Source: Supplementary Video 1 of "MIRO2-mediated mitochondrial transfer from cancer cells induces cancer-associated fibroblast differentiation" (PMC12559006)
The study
The authors grow human cancer cells together with human primary skin fibroblasts (HPFs) and study how the two cell types interact and how the fibroblasts are affected.

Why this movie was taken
It is live imaging of a direct coculture of A431 carcinoma cells and HPFs on a glass-bottomed dish. The A431 cells stably express LifeAct-RFP (red, actin) and were stained with MitoTracker green (green, mitochondria) before coculture; the HPFs were not stained. Grey is the label-free refractive index signal from a Tomocube HT-X1 holotomographic microscope, which shows all cells. There is one square field in the centre with black on both sides; a small red mark at lower left appears to read XY (plane of view), and a red scale bar at lower right is too small to read with certainty. The methods give one image every 5 min for 6 h, but the file has only about 13 distinct frames and no printed clock, so the span shown is unsure.

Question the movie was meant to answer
In a living coculture, where are the red and green signals relative to the labelled and unlabelled cells, and does this change over time?

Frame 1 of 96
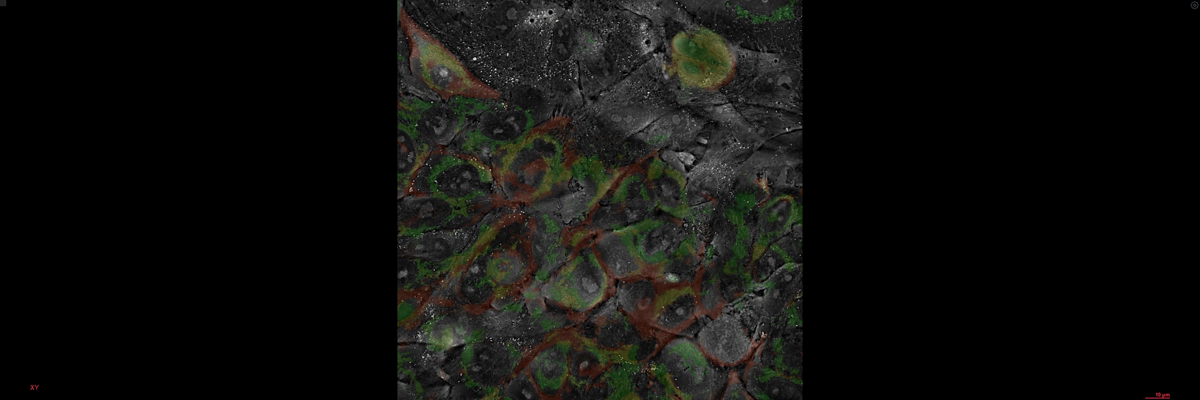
Two human cell types share this dish. A431 carcinoma cells carry LifeAct-RFP on their filamentous actin and MitoTracker in their mitochondria, while the unstained skin fibroblasts (HPFs) show only by refractive index. A431 cells are epithelial: they pack into islands, with actin concentrated beneath their shared borders and mitochondria around the nucleus. Fibroblasts spread long and flat, with actin bundles that LifeAct cannot report here because they lack the probe. MitoTracker signal inside a fibroblast would therefore suggest that mitochondria, or dye, had come from a carcinoma cell. In other cocultures, mitochondria pass between cells through thin actin-based bridges or shed vesicles, but dye alone can also pass and stain the recipient's own mitochondria (PMC10917768, PMC13030966).

The coculture is already in close contact. A431 cells form a packed island, LifeAct outlining many borders and MitoTracker ringing dark nuclei with prominent nucleoli. Fibroblasts, elongated and granular, fill the area beyond its edge. Two labelled bodies lie apart among them: one tapered, spread cell, and one round, thick body holding two smooth, nucleus-like ovals, so it is probably a tight pair or a binucleate cell rather than one entering mitosis. MitoTracker without obvious LifeAct also lies in the fibroblast area, as a large patch far from the island and a few specks beside a fibroblast nucleus. These could be transferred mitochondria, leaked dye or dim A431 cells; one frame cannot decide, nor show any movement.

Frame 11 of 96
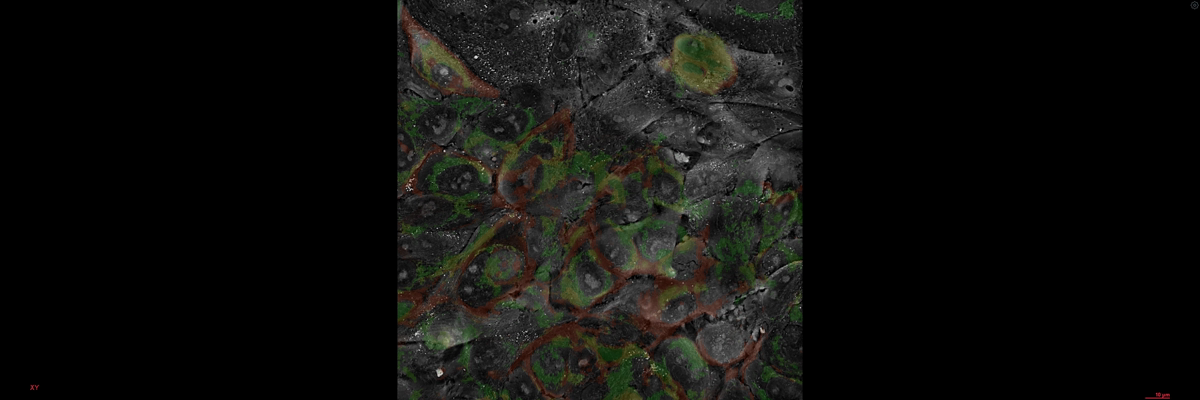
The carcinoma island stays cohesive while its cells reshape and shift against one another, probably by actomyosin contraction and junction remodelling. Along the island's upper edge, the A431 cell that already had a LifeAct-rich front draws it into a sharper point that reaches further among the fibroblasts. Inside the island, two neighbours have become more compact, with LifeAct still marking their shared borders.

A large mitochondrial change lies beside the island: a narrow MitoTracker band has opened into a broad field of grains and short threads, with little LifeAct over it. The host cell probably spread, or its mitochondria dispersed along microtubules. It could be a fibroblast holding acquired mitochondria or a weakly expressing A431 cell; I see no bridge or crossing organelle.

The isolated round body matters more for exchange. It bulges on one flank, and just outside its border a plume of MitoTracker signal without LifeAct now lies over the neighbouring fibroblast, larger than the few specks there before. Shedding or a thin extension from the A431 cell could produce it.

The distant MitoTracker patch barely moves and remains granular, which favours labelled organelles over free dye, though transferred dye could stain a fibroblast's own mitochondria. Only one real time step separates these views, so the order of changes is unresolved.

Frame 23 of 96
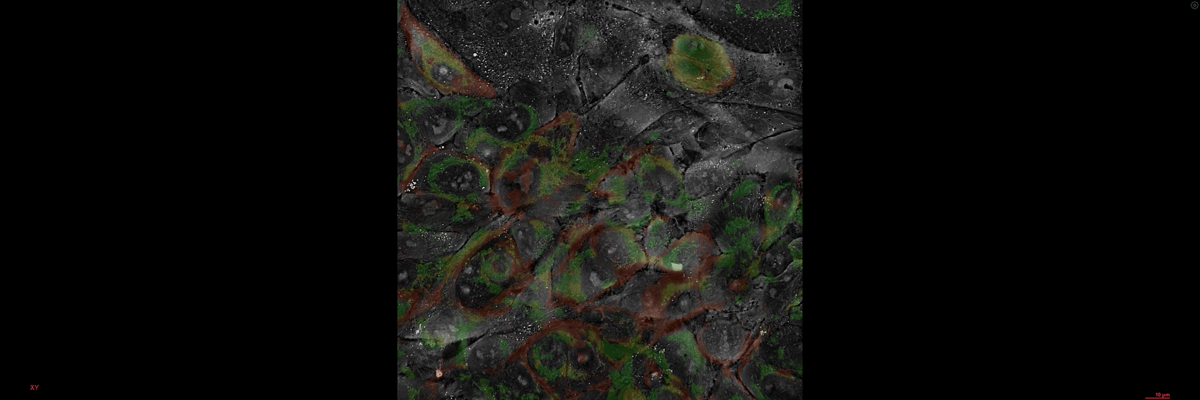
The carcinoma island keeps its cohesion while its cells rearrange. Near its centre, closely packed A431 cells have rounded and partly separated: LifeAct still traces their borders, but gaps have opened, and one small cell with a MitoTracker-labelled network now stands out between two larger neighbours. Cortical contraction pulling against cell junctions probably drives this. The small dense, bright spot there is now a larger block, perhaps compacted mitochondria or debris, so I would not read it as transfer.

Beside the island, the LifeAct-poor cell keeps its MitoTracker signal, but the mitochondria have regrouped into a central cluster and a separate patch near its upper edge. This suggests redistribution within the host, whose identity remains open.

The isolated A431 body among the fibroblasts has pulled in its side bulge and become smoother and slightly longer, and its two nucleus-like ovals persist, so it is not rounding for mitosis. The plume outside it has shrunk, leaving a small LifeAct-free MitoTracker patch over the fibroblast. Beside another fibroblast's nucleus, farther off, the MitoTracker specks have about doubled in area. Labelled material is probably entering or gathering in these fibroblasts, though dye, or organelles moving up into focus, would look the same. The distant patch is nearly unchanged.

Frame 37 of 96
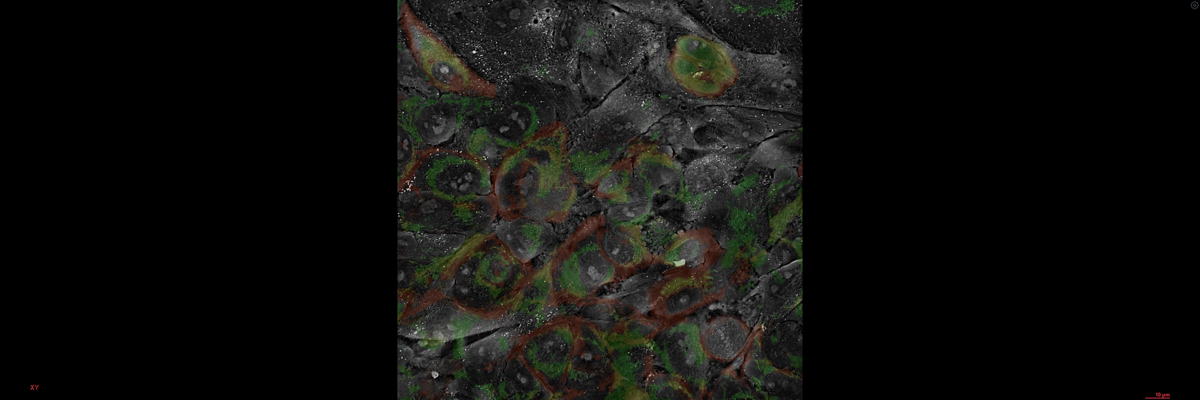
MitoTracker signal is spreading in the fibroblasts. New grain clusters appear in two places that held little or none before: near the fibroblast nucleus with the earlier specks, and in the fibroblast below the isolated A431 body, where a small patch also lies farther from that body than before. LifeAct does not accompany them. Labelled mitochondria delivered from carcinoma cells would do this, as would dye staining the fibroblasts' own mitochondria or organelles rising into focus; I see no bridge or organelle in transit.

The carcinoma island keeps remodelling. Two crowded A431 nuclei that seemed to share one outline are now divided by a LifeAct-rich arc, most simply because overlapping neighbours slid apart. No mitotic figure precedes this, so I would not call it division.

The small cell between larger neighbours has lost its clear nucleus and LifeAct cap, its mitochondria look more granular, and bleb-like bulges ring its ragged edge. Cortical contraction, probably with detachment or early death, would explain this, though a focal shift could hide the nucleus.

The pointed A431 cell at the upper edge has drawn back, so its protrusion was not steady advance. The LifeAct-poor cell's mitochondria extend toward the LifeAct-positive area below, without a resolved bridge. The isolated A431 body stays compact, with a fine internal boundary and a third oval coming into view.

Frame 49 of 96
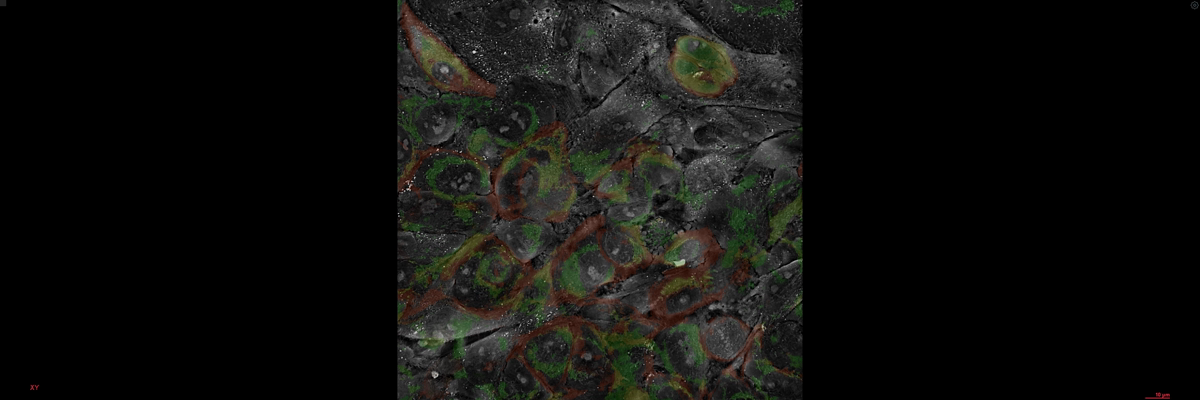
The coculture shows no resolvable change here. Every cell border, nucleolus and MitoTracker grain I can compare matches the previous view, including the blebbed cell's ragged edge. Living mitochondria and membrane blebs would normally shift within one 5 min step, so this is probably the same time point held in the file. It is not evidence that the cells paused, that the blebbing cell stabilised, or that mitochondrial exchange stopped.

One cell at the island's lower edge deserves attention: it is round, with a thin LifeAct cortex, no clear nuclear boundary, and dense grains in a rough central column. Rounding with aligned chromosomes would look like this, so it may be an A431 cell in mitosis, though a detaching or dying cell remains possible. Separation into two daughters would settle it.

The LifeAct-poor cell still holds MitoTracker-labelled mitochondria with no visible bridge, so their origin remains open.

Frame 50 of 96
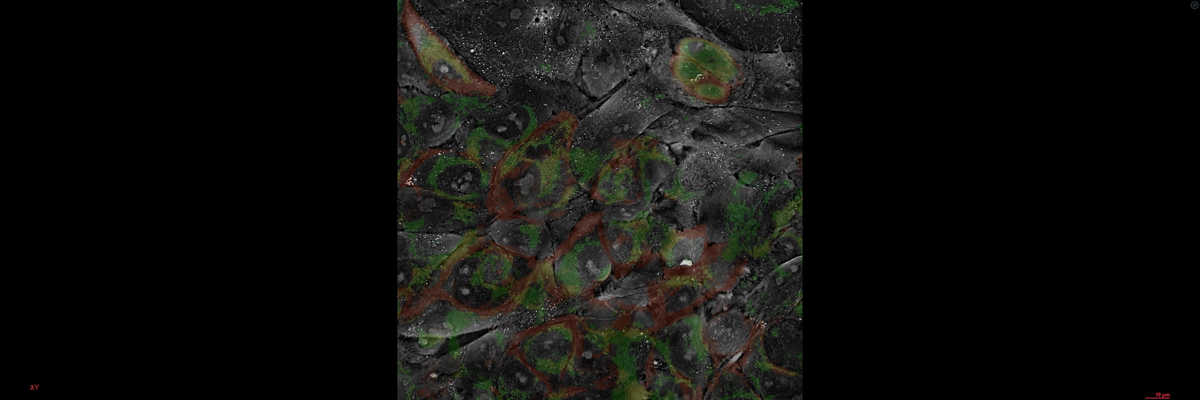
The A431 cells resume remodelling, confirming that the previous stillness was a held time point. A fibroblast-like, unlabelled cell at the island's edge has probably entered prophase: its large nucleus, which earlier showed separate nucleolus-like clumps, is now filled with a fine mesh of short threads while the cell remains spread. Condensing chromosomes raise the local refractive index and would look like this.

The blebbed cell has lost most of its visible area: its grainy mitochondria are confined to a narrow strip, and the LifeAct-bordered neighbour on its far side now lies closer. The neighbours may be squeezing it out or covering it, or it may have left the focal plane.

At the island's upper edge, one A431 cell extends its actin-rich point again. Its neighbour is rounder, with mitochondria spread across the former nuclear area.

The isolated A431 body now has a thick LifeAct partition setting off a third nucleus-like oval. Since two ovals were visible from the start and no mitotic figure preceded this, it is probably a cluster of adhering cells whose contact has come into view, rather than cytokinesis.

MitoTracker grains persist in the fibroblasts, still without a visible bridge. The suspected mitotic A431 cell shows no daughters and has lost its neat round outline, weakening that reading.

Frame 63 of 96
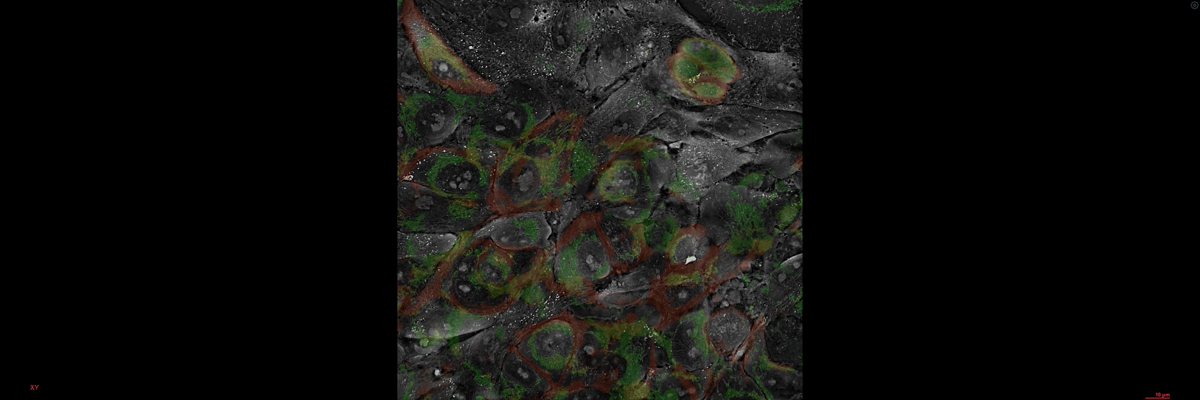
The fibroblast-like cell at the island's edge has probably moved on into late prophase or prometaphase. Thick, bright, unlabelled threads now fill the region where fine threads lay before, and no nuclear outline remains, although the cell still keeps a spread, angular edge. Condensed chromosomes are visible by refractive index alone in other mitotic cells (PMC6912651), so these threads are more likely chromosomes than mitochondria. MitoTracker grains overlie only its lower flank, next to a labelled neighbour, and could belong to that neighbour.

The A431 island stays cohesive while cortical actin tightens locally. Near its centre, the LifeAct-rich border between two neighbours has straightened, consistent with tension across their contact. In the upper-edge cell, a nucleus with several nucleoli shows again inside a MitoTracker ring, so its mitochondria had probably overlain it or the focal plane shifted. Where the blebbed cell had shrunk to a strip, a smooth body ringed by MitoTracker now lies. It may have respread or returned to focus, or a neighbour may have moved in, so its death is not established.

The isolated A431 body keeps its LifeAct partition and three ovals, supporting a cell cluster. A smooth LifeAct-poor cell wedged into the island keeps one confined MitoTracker patch. Labelled grains remain in the fibroblasts at much the same extent.

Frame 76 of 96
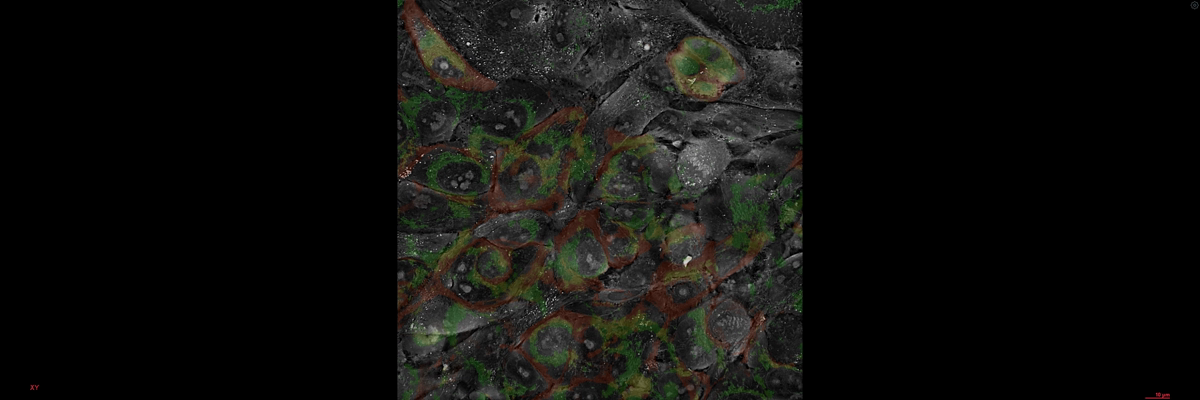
The granular, fibroblast-like cell at the island's edge has rounded up within one real time step. Its angular, spread outline has become a smooth dome, and its higher refractive signal fits cytoplasm gathering into a thicker body. Loss of substrate adhesion with cortical contraction does this during mitosis, and the chromosome-like threads that formed before it rounded make mitosis more likely than simple detachment. No nuclear outline is clear, and the threads now cluster centrally, as chromosomes do when they gather toward the spindle's middle. Its MitoTracker signal is sparse and mostly along the side facing the island, where a neighbour's mitochondria could overlap.

The LifeAct-bordered round cell at the lower edge shows several short parallel bars, evenly spaced. Such regular stripes could come from movement during the exposure as easily as from chromosomes, and no daughters appear, so they do not settle whether it is mitotic.

Next to the first cell, the upper-edge A431 cell's tight mitochondrial ring has loosened. The LifeAct-poor hosts, including the cell wedged in the island, keep their MitoTracker patches. In the fibroblasts, grains beside one nucleus have spread into a looser scatter while the clusters that appeared later have thinned, consistent with labelled organelles dispersing through the host; no crossing is visible.

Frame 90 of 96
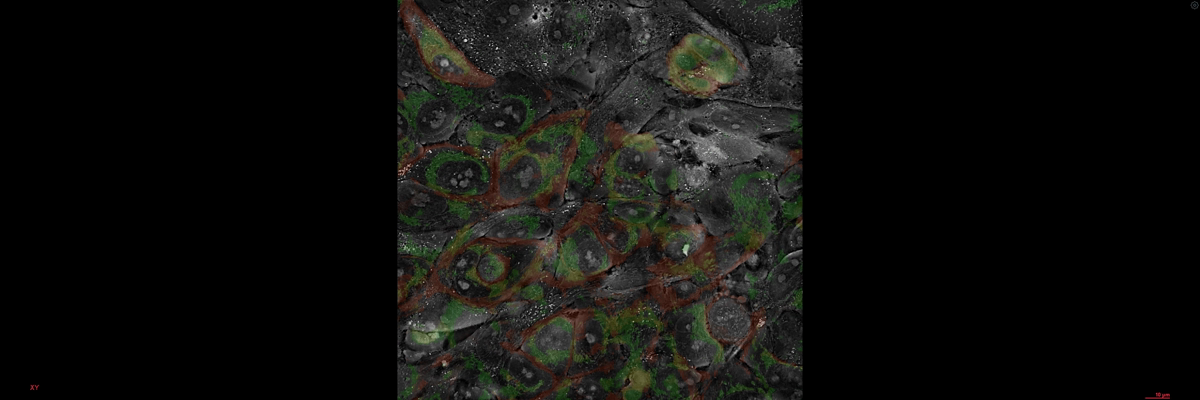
The rounded fibroblast-like cell has probably divided. Its single dome is gone, replaced by two dense, granular bodies with a dark gap and dark bubbles between them: a small round one beside the island, and a much larger elongated one flattening among the fibroblasts. The earlier sequence of condensing threads, rounding and central clustering supports mitosis, although no furrow was caught. The unequal sizes leave room for a failed division, blebbing or a focal effect. Separation and respreading normally take tens of minutes, so the real step is probably longer than 5 min.

Neither body carries clear MitoTracker signal. The patch stays with the smooth neighbouring cell, so the earlier grains probably belonged to that neighbour and do not support transfer.

Other fibroblasts do hold labelled material. Beside one fibroblast nucleus, MitoTracker grains now form a longer scatter of short threads, in the next fibroblast they are fainter and dispersed, and a further patch shows at the field's margin, where it may have entered from outside. No LifeAct accompanies them.

In the broad LifeAct-poor cell, mitochondria now curve around a clearer, nucleus-like area, consistent with perinuclear regrouping. The lower-edge round cell has lost its distinct bars and shows scattered grains beside LifeAct-positive blebs, with no daughters, so its mitosis is unconfirmed.

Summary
A431 cells hold together as an epithelial island through actin-rich contacts, while fibroblasts spread around them. LifeAct reports carcinoma actin, and MitoTracker was loaded only into carcinoma mitochondria. The file holds only eight distinct images, each repeated. They would span 35 min at 5 min each, or be about 50 min apart if they cover six hours; the speed of one apparent mitosis favours the wider spacing.

From frames 1 to 23, A431 cells shifted against one another and mitochondria beside the island opened into a broad field, then regrouped. MitoTracker signal also appeared outside the isolated A431 body. By frame 37 new MitoTracker grains lay in fibroblasts, and a crowded central A431 cell had blebbed. A fibroblast-like cell condensed thread-like chromosomes (frames 50 and 63), rounded (76) and became two unequal bodies (90), probably by division.

The island stayed cohesive throughout. The isolated round A431 body is probably a cluster or multinucleate: it showed two nucleus-like ovals from the start and three, with a LifeAct partition, from frame 50.

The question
LifeAct stays mainly at the borders of A431 cells, and I saw none clearly appear in a fibroblast. MitoTracker marks these cells but also lies in LifeAct-poor cells beside the island, in a distant patch, and as small grains in unlabelled fibroblasts. This does change over time. In the fibroblasts between the island and the isolated A431 body, the labelled area rises about fivefold from frame 1 to frame 37, then stays near that level through frame 90 while the grains disperse. Total MitoTracker area across the field stays nearly constant while this happens. The pattern is what transfer of mitochondria from carcinoma cells to fibroblasts would give. It does not prove it: I saw no bridge or organelle in transit, MitoTracker dye can pass between cells without mitochondria (PMC10917768, PMC13030966), and a small focal change could reveal grains already present.

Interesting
1. One large A431 cell keeps a round body ringed by LifeAct and MitoTracker pressed against its own indented nucleus (frames 1–90). A crescent-shaped host nucleus is typical of entosis (PMC10907354), so this may be a living cell inside another, though overlap is possible. Confidence is moderate. Optical sections with membrane and lysosome markers would distinguish these.

2. A plume of MitoTracker signal without LifeAct lies just outside the isolated A431 body (frame 11), leaves a small patch over the fibroblast (frame 23), and grains appear deeper in that fibroblast by frame 37. Shed organelles taken up by the fibroblast would fit, but the grains cannot be traced between images. Confidence is low to moderate. A genetically encoded mitochondrial tag, a fibroblast membrane marker and faster z-stacks would test this.

3. The central blebbing cell shrinks to a strip (frames 37–50), yet a MitoTracker-ringed body occupies its place at frame 63. It may have blebbed and recovered, or been covered and replaced by a neighbour. Confidence is low, because focus could have shifted. A caspase reporter with z-stacks would show whether it died.

